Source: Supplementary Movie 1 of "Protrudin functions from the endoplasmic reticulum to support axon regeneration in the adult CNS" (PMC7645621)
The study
The authors overexpress the endoplasmic reticulum adaptor protein Protrudin in rat neurons, cut single axons with a UV laser, and test how the axons respond to injury.

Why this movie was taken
It gives example recordings from the laser axotomy assay. Cortical neurons from E18 rat embryos were transfected at 10 days in vitro and cut at 13-17 days, at least 600 µm from the cell body. The conditions are mCherry control plasmid, mCherry-wild-type Protrudin and mCherry-phosphomimetic Protrudin (phosphorylation sites mutated). The file begins on black and seems to show the examples one after another; which clip is which condition must be read from any labels. The image is grey with dark signal on a light background, probably inverted mCherry fluorescence. A red arrow probably marks the cut, as in the paper's related figure. Imaging was every 30 min for 14 h; the clock (h:min:s) appears to be elapsed time and may restart with each clip. Scale bar 50 µm.

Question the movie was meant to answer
What does each cut axon do during the hours after injury, and does this differ between conditions?

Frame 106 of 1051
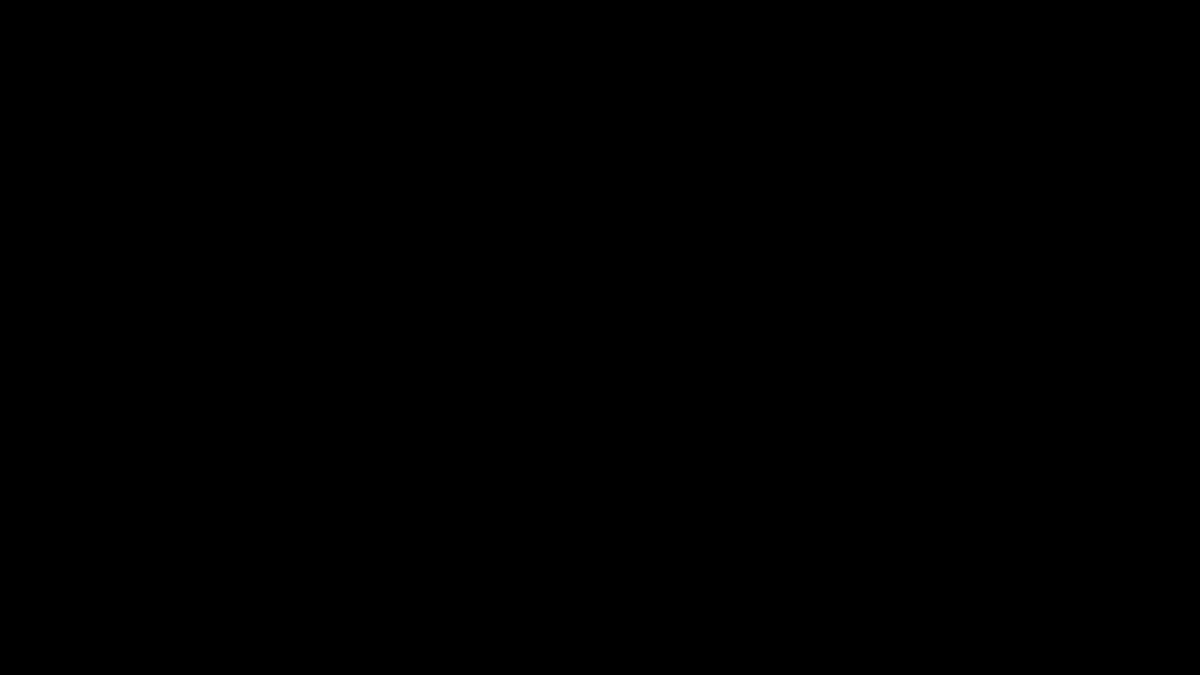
The system is a single axon of a rat cortical neuron expressing mCherry alone, named on an "mCherry Control" card, and matured for about two weeks in culture. As they mature, these neurons lose much of their capacity to regrow a cut axon, while Rab11 vesicles become excluded from it (PMC5779230). The axon depends on a distant cell body: microtubules and motors carry membrane, receptors and organelles outward, and axonal ER runs along its length. Protrudin sits in the ER membrane and, from other studies, links ER to kinesin-1, Rab11 and late endosomes, so raising its level, or mimicking its phosphorylation, may bring more growth material to the tip. This first neuron has only its normal amount.

A laser cut at least 600 µm from the soma probes this supply. Typically calcium enters, the membrane must reseal, and the proximal stump dies back. It then either stalls as a swollen retraction bulb or rebuilds microtubules and actin into a growth cone, while the distal piece, severed from the soma, eventually degenerates. The test is whether Protrudin shifts the proximal stump toward regrowth, and this axon sets the reference.

After the title and condition cards the screen goes black, so the state of the neuron cannot be read yet. The blank does not show absent mCherry or a dead cell.

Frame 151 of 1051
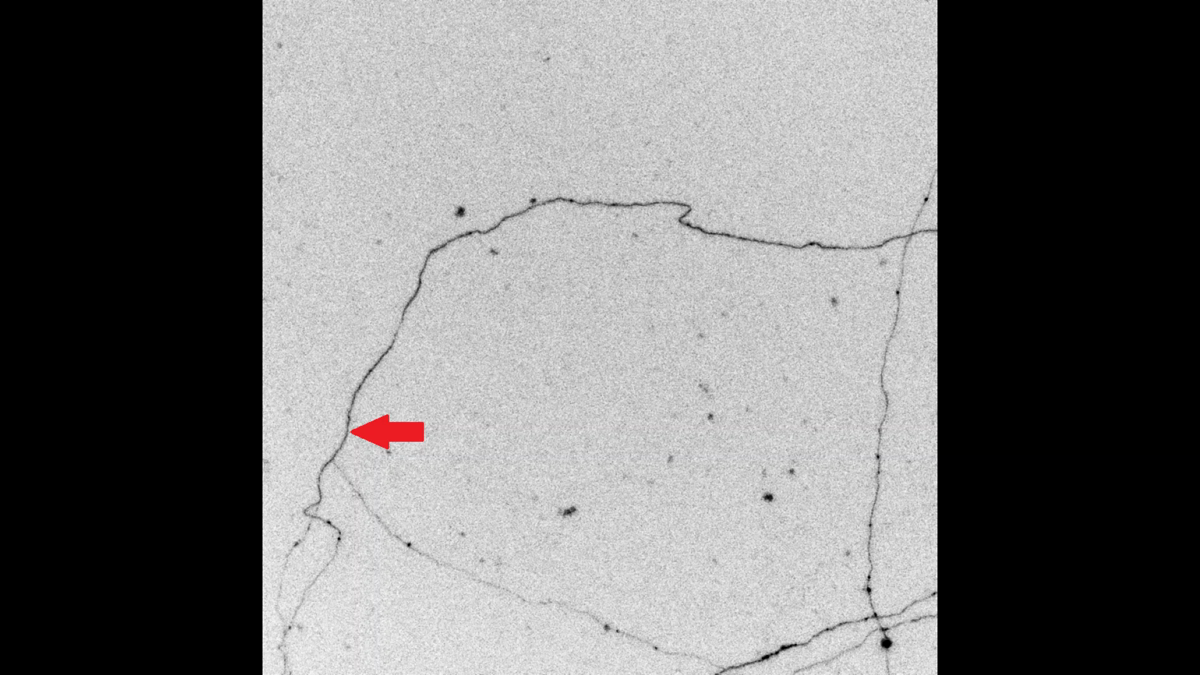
The control axon is intact and still connected to its supply from the cell body: the caption reads "Before Cut", and the mCherry signal runs unbroken through the point marked by the arrow. Free mCherry fills the cytoplasm, so it outlines the whole axon. The axon is smooth and fairly even in calibre on one side of that point. On the other side it gives off a faint process and then splits into thin, beaded branches. Axons usually thin as they branch, so the soma probably lies off-field beyond the thicker end, and the cut should isolate the whole terminal arbor from it. The beads are probably varicosities, local swellings that often hold presynaptic vesicles or mitochondria, rather than degeneration, since the branches remain continuous.

Other labelled neurites nearby can serve as uninjured references, unless they belong to the same neuron. Nothing moves because this is one held pre-injury image, so it says nothing about growth. What follows here should show how a mature axon responds without extra Protrudin.

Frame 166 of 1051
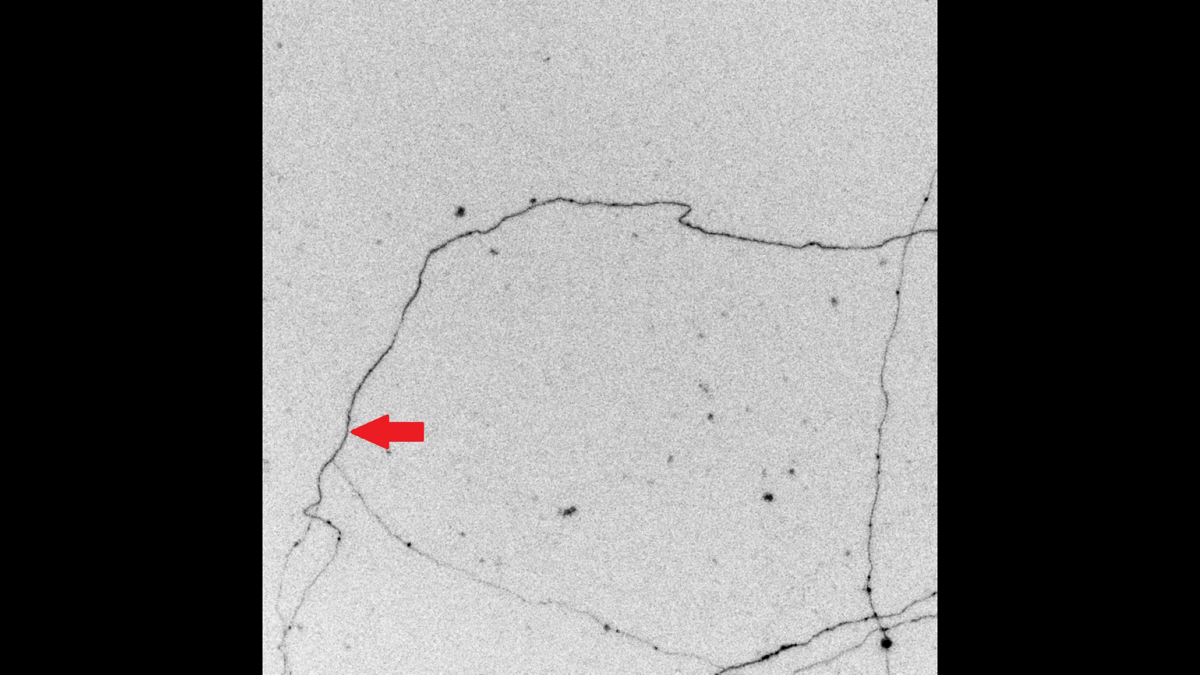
The axon shows no visible change and remains uninjured: mCherry still runs unbroken past the arrow into the side process and the beaded terminal branches. There is no gap, no swollen stump and no fragmentation. The branches and their varicosities keep the same shape and position, as do the neighbouring neurites, so this is still the same held pre-injury image. It therefore says nothing about how stable the axon is over real time, and gives only the baseline for measuring dieback or regrowth.

Continuous cytoplasmic mCherry fits an intact axon, although it does not directly show that transport or the ER inside is working. As the control neuron, this axon has no added Protrudin, so whatever it does after the cut reflects its own regenerative machinery.

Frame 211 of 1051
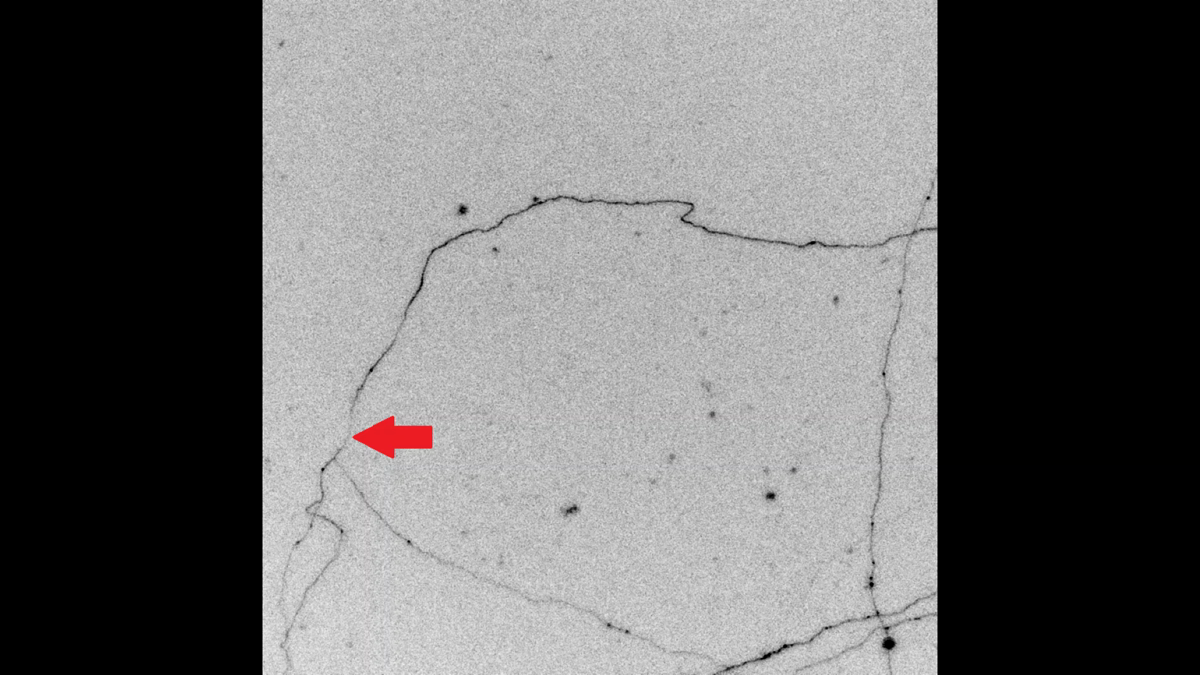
The control axon is now severed. mCherry stops on both sides of a gap of roughly 25 µm at the arrow, just before the side process leaves, and a caption in this interval reads "After Cut". If the soma lies beyond the thicker end, as suggested earlier, the side process and beaded arbor have lost their supply from it.

The axon thins and fades toward the gap on the presumed proximal side, and a few small beads now stand out near both ends. This probably reflects local loss of cytoplasm, calcium entry and early cytoskeletal breakdown, although photobleaching by the laser could add to the fading. There is no retraction bulb or growth cone yet, and the distal branches remain continuous, so degeneration is not evident.

An uncut neighbouring neurite has also gained a bead, so some beading is ordinary cargo or varicosity movement. The post-cut image then holds still, so it gives no dieback rate.

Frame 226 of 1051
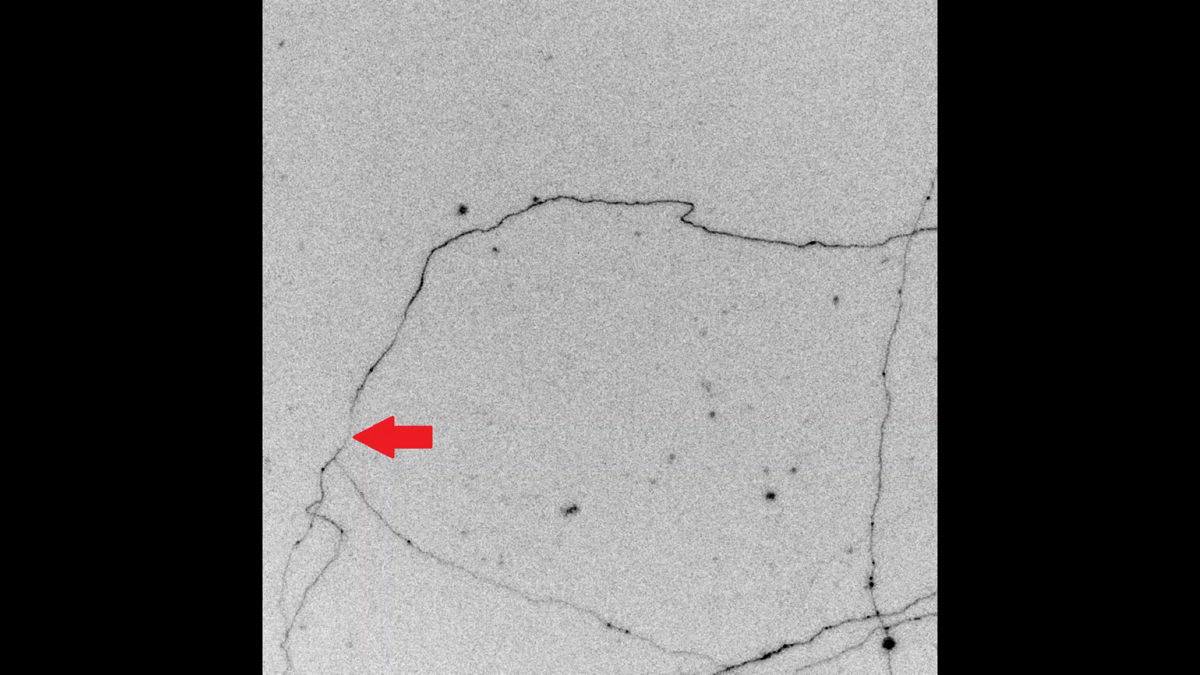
The cut axon shows no visible change: the gap at the arrow is the same width, the thinned stump on the presumed proximal side ends in the same place, and the side process and beaded arbor beyond the cut remain continuous. Even the varicosities of uncut neighbours, which had shifted between the pre- and post-cut images, are fixed here, so this is the same held image taken soon after injury.

The stillness therefore cannot be read as a stalled stump or as resistance to dieback. It sets the starting point from which retraction, bulb formation or regrowth of this mCherry control axon can be measured. The severed state rests on the break in mCherry, which could in principle be bleaching alone. Only the behaviour of the two stumps over hours can show that the axon is physically cut.

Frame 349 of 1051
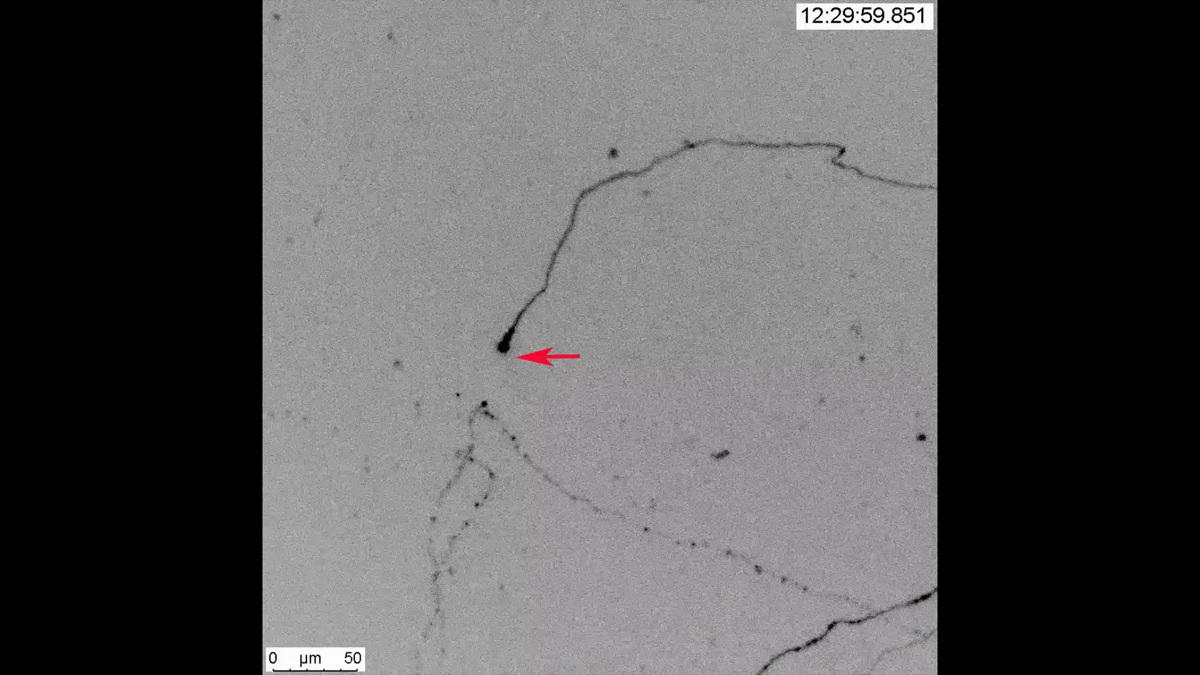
The control axon's proximal stump has sealed and stalled as a retraction bulb, with no regrowth by 12.5 h. Its recording opens at 2 h, when the stump already ends in a round swelling close to where it ended just after the cut. In this kind of assay, cytoplasm flows back to the sealed tip and builds a bulb within 1-3 h (PMC5779230). The swelling widens from about 7 to 10 µm and its mCherry content roughly doubles, while its tip stays within a micrometre or two of its starting place relative to nearby debris. The soma is probably still delivering cytoplasm and organelles, but disorganised microtubules at the tip may not turn that delivery into a growth cone.

The side process and arbor follow the opposite course, which supports the earlier guess about where the soma lies. By 2 h the short piece between cut and branch point is lost, and the severed end also gathers a bead, so a swelling at a cut end does not by itself require a soma. Beads spread along the branches, clearly from about 7-9 h, and the finer branches break up by 11-12.5 h while an uncut neighbour stays continuous. This resembles Wallerian degeneration, in which, in other work, NMNAT2 loss activates SARM1.

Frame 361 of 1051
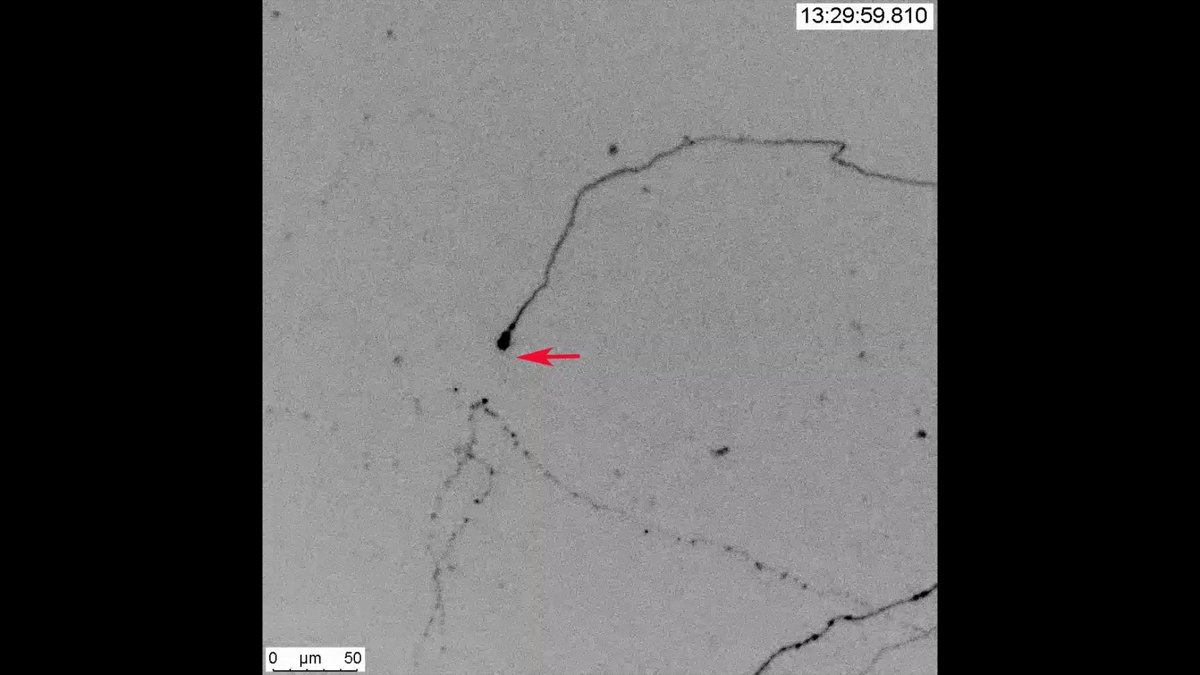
The control axon's proximal stump remains a stalled retraction bulb at 13.5 h, and its contents are being redistributed rather than used to extend. At 12.5 and 13 h the terminal swelling tapers back into a thick, mCherry-filled neck. By 13.5 h the neck has slimmed and the end is a broader, more compact oval about 12 µm wide, so cytoplasm from the neck has probably moved into the bulb. No growth cone or new branch is visible. The shaft behind it stays smooth and continuous, so the failure is confined to the tip and the neuron is not visibly dying back.

The tip keeps its distance from nearby fixed debris, which drifts with the whole field by a few micrometres, so the bulb neither advances nor retracts.

The severed arbor persists as rows of beads with little further loss. Its fragments are not being cleared quickly, perhaps because few phagocytic glia are nearby. An uncut neighbour remains continuous.

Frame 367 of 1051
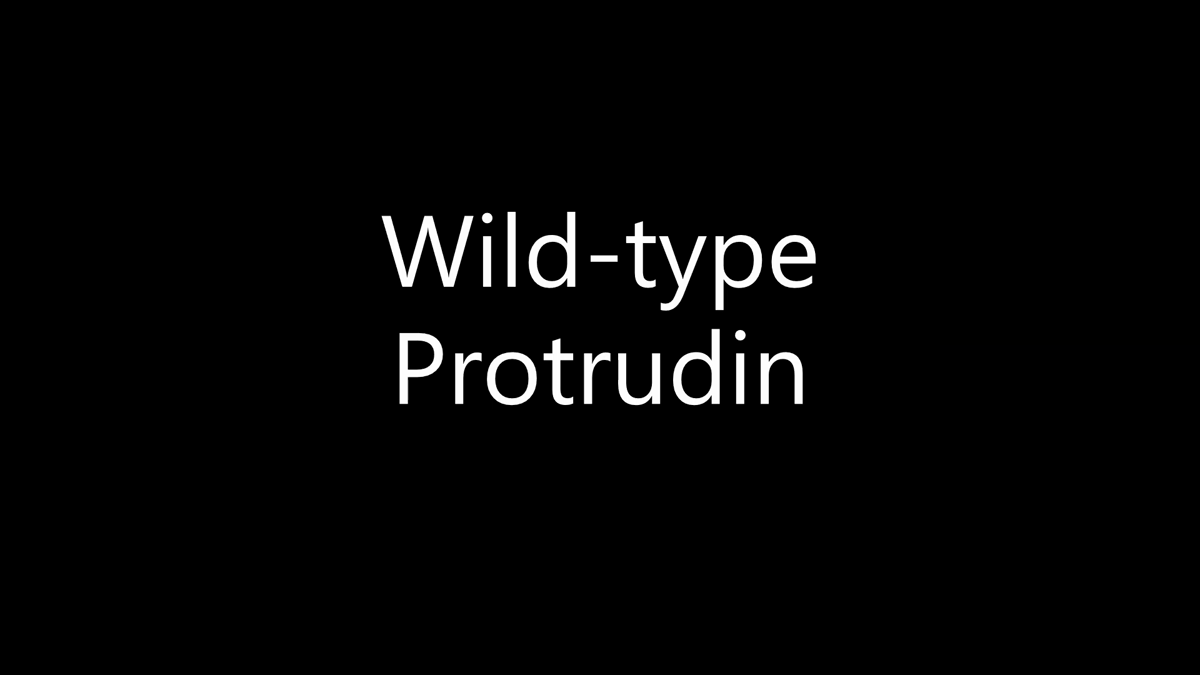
The next neuron will be one overexpressing wild-type Protrudin, since the recording of the mCherry control axon ends at about 13.5 h and gives way to a card naming that condition. The control's stalled retraction bulb is one example of what a mature cortical axon does with its normal amount of Protrudin: it seals and survives, but does not rebuild a growth cone. This is the commoner outcome at later ages, when other work finds that few cut cortical axons regrow (PMC5779230).

No cell is visible here, so nothing yet shows what extra Protrudin does. If more of it on axonal ER brings ER, Rab11 endosomes and other growth material to the cut tip, the proximal stump might form a growth cone instead of a bulb. The severed distal piece should probably still degenerate, because Protrudin has no obvious way to replace its lost somatic supply. A single axon per condition can illustrate such a difference but cannot establish how often it occurs.

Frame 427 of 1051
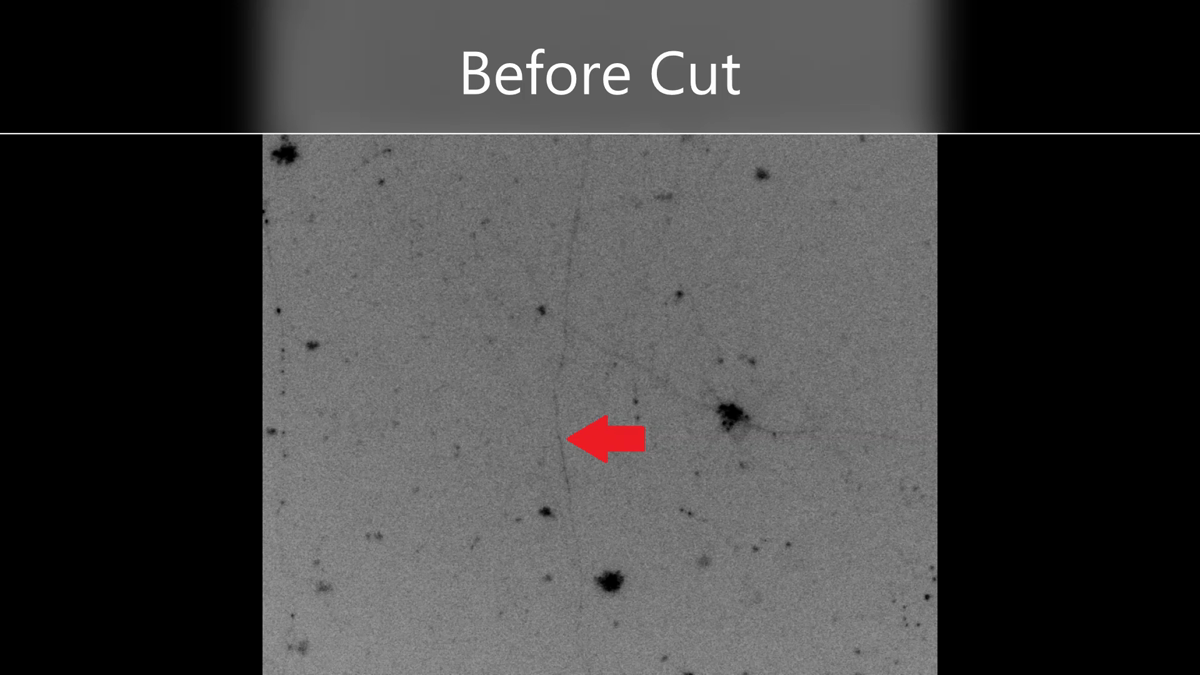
The second axon, from a neuron overexpressing wild-type Protrudin according to the preceding card, is still uninjured. Under the "Before Cut" caption, a thin, fairly straight process can be traced past the arrow in both directions, with no obvious gap, bulb or branch point there.

Its signal is faint, perhaps because this mCherry is fused to Protrudin and so mainly marks axonal ER and associated membranes, whereas free mCherry would fill the cytoplasm. Lower expression, a finer axon or display contrast could also explain it, so faintness does not show that the axon is weak or that Protrudin is scarce at the cut site.

Neither direction shows a soma or clear taper, so which side is proximal is unknown. A separate neurite at the field edge already appears as a row of beads with faint links, either varicosities or earlier degeneration, so beading here need not follow from the laser. This held image gives only the baseline for a regrowth response.

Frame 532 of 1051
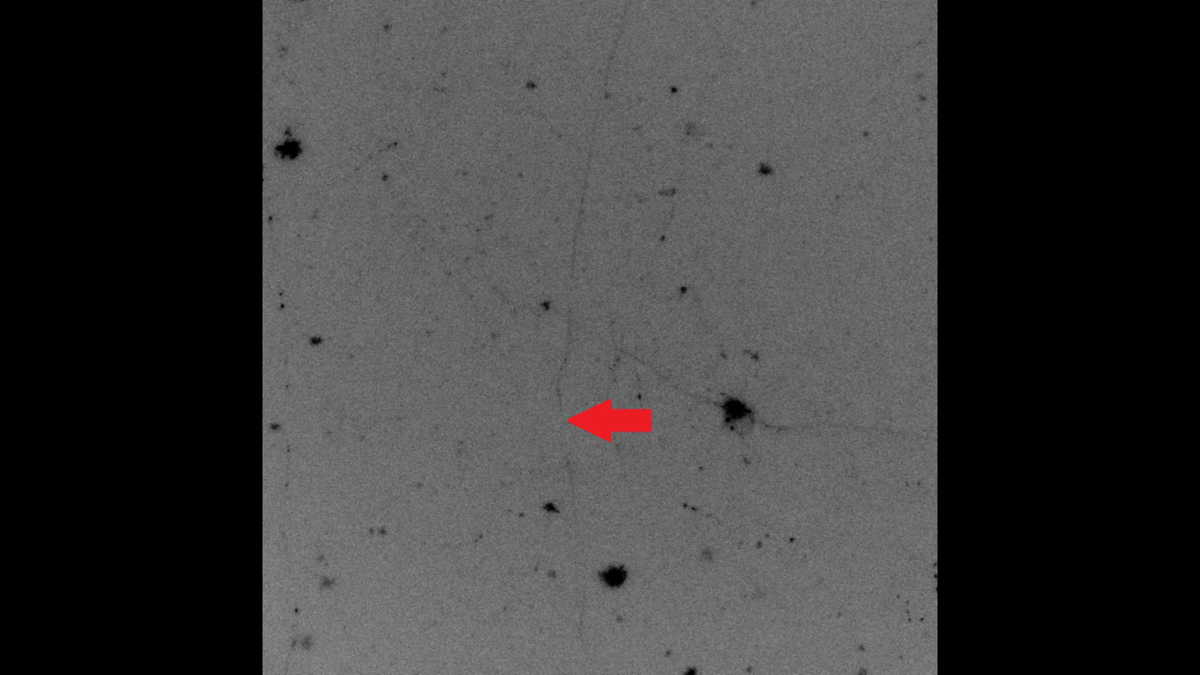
The presumed wild-type Protrudin axon is now severed: its signal runs unbroken past the arrow before the cut, and afterwards a short gap separates two faint stumps. Neither stump carries an obvious bulb or growth cone, so this image catches the injury before any visible repair. Calcium entry and loss of cytoskeleton beside the cut probably contribute to the gap, but bleaching could widen it in so faint an axon. A second weak stretch lies farther along one stump, where local thinning, focus or bleaching cannot be told apart.

The oblique neurite nearby stays traceable, so the break is local. In uncut neurites, several beads have faded or shifted, including in the row at the field edge, where a faint strand is now visible. This favours changing varicosities or cargo over the degeneration I considered earlier, though focus may contribute.

The post-cut image then holds still, so it reveals neither dieback nor regrowth, nor which stump is proximal.

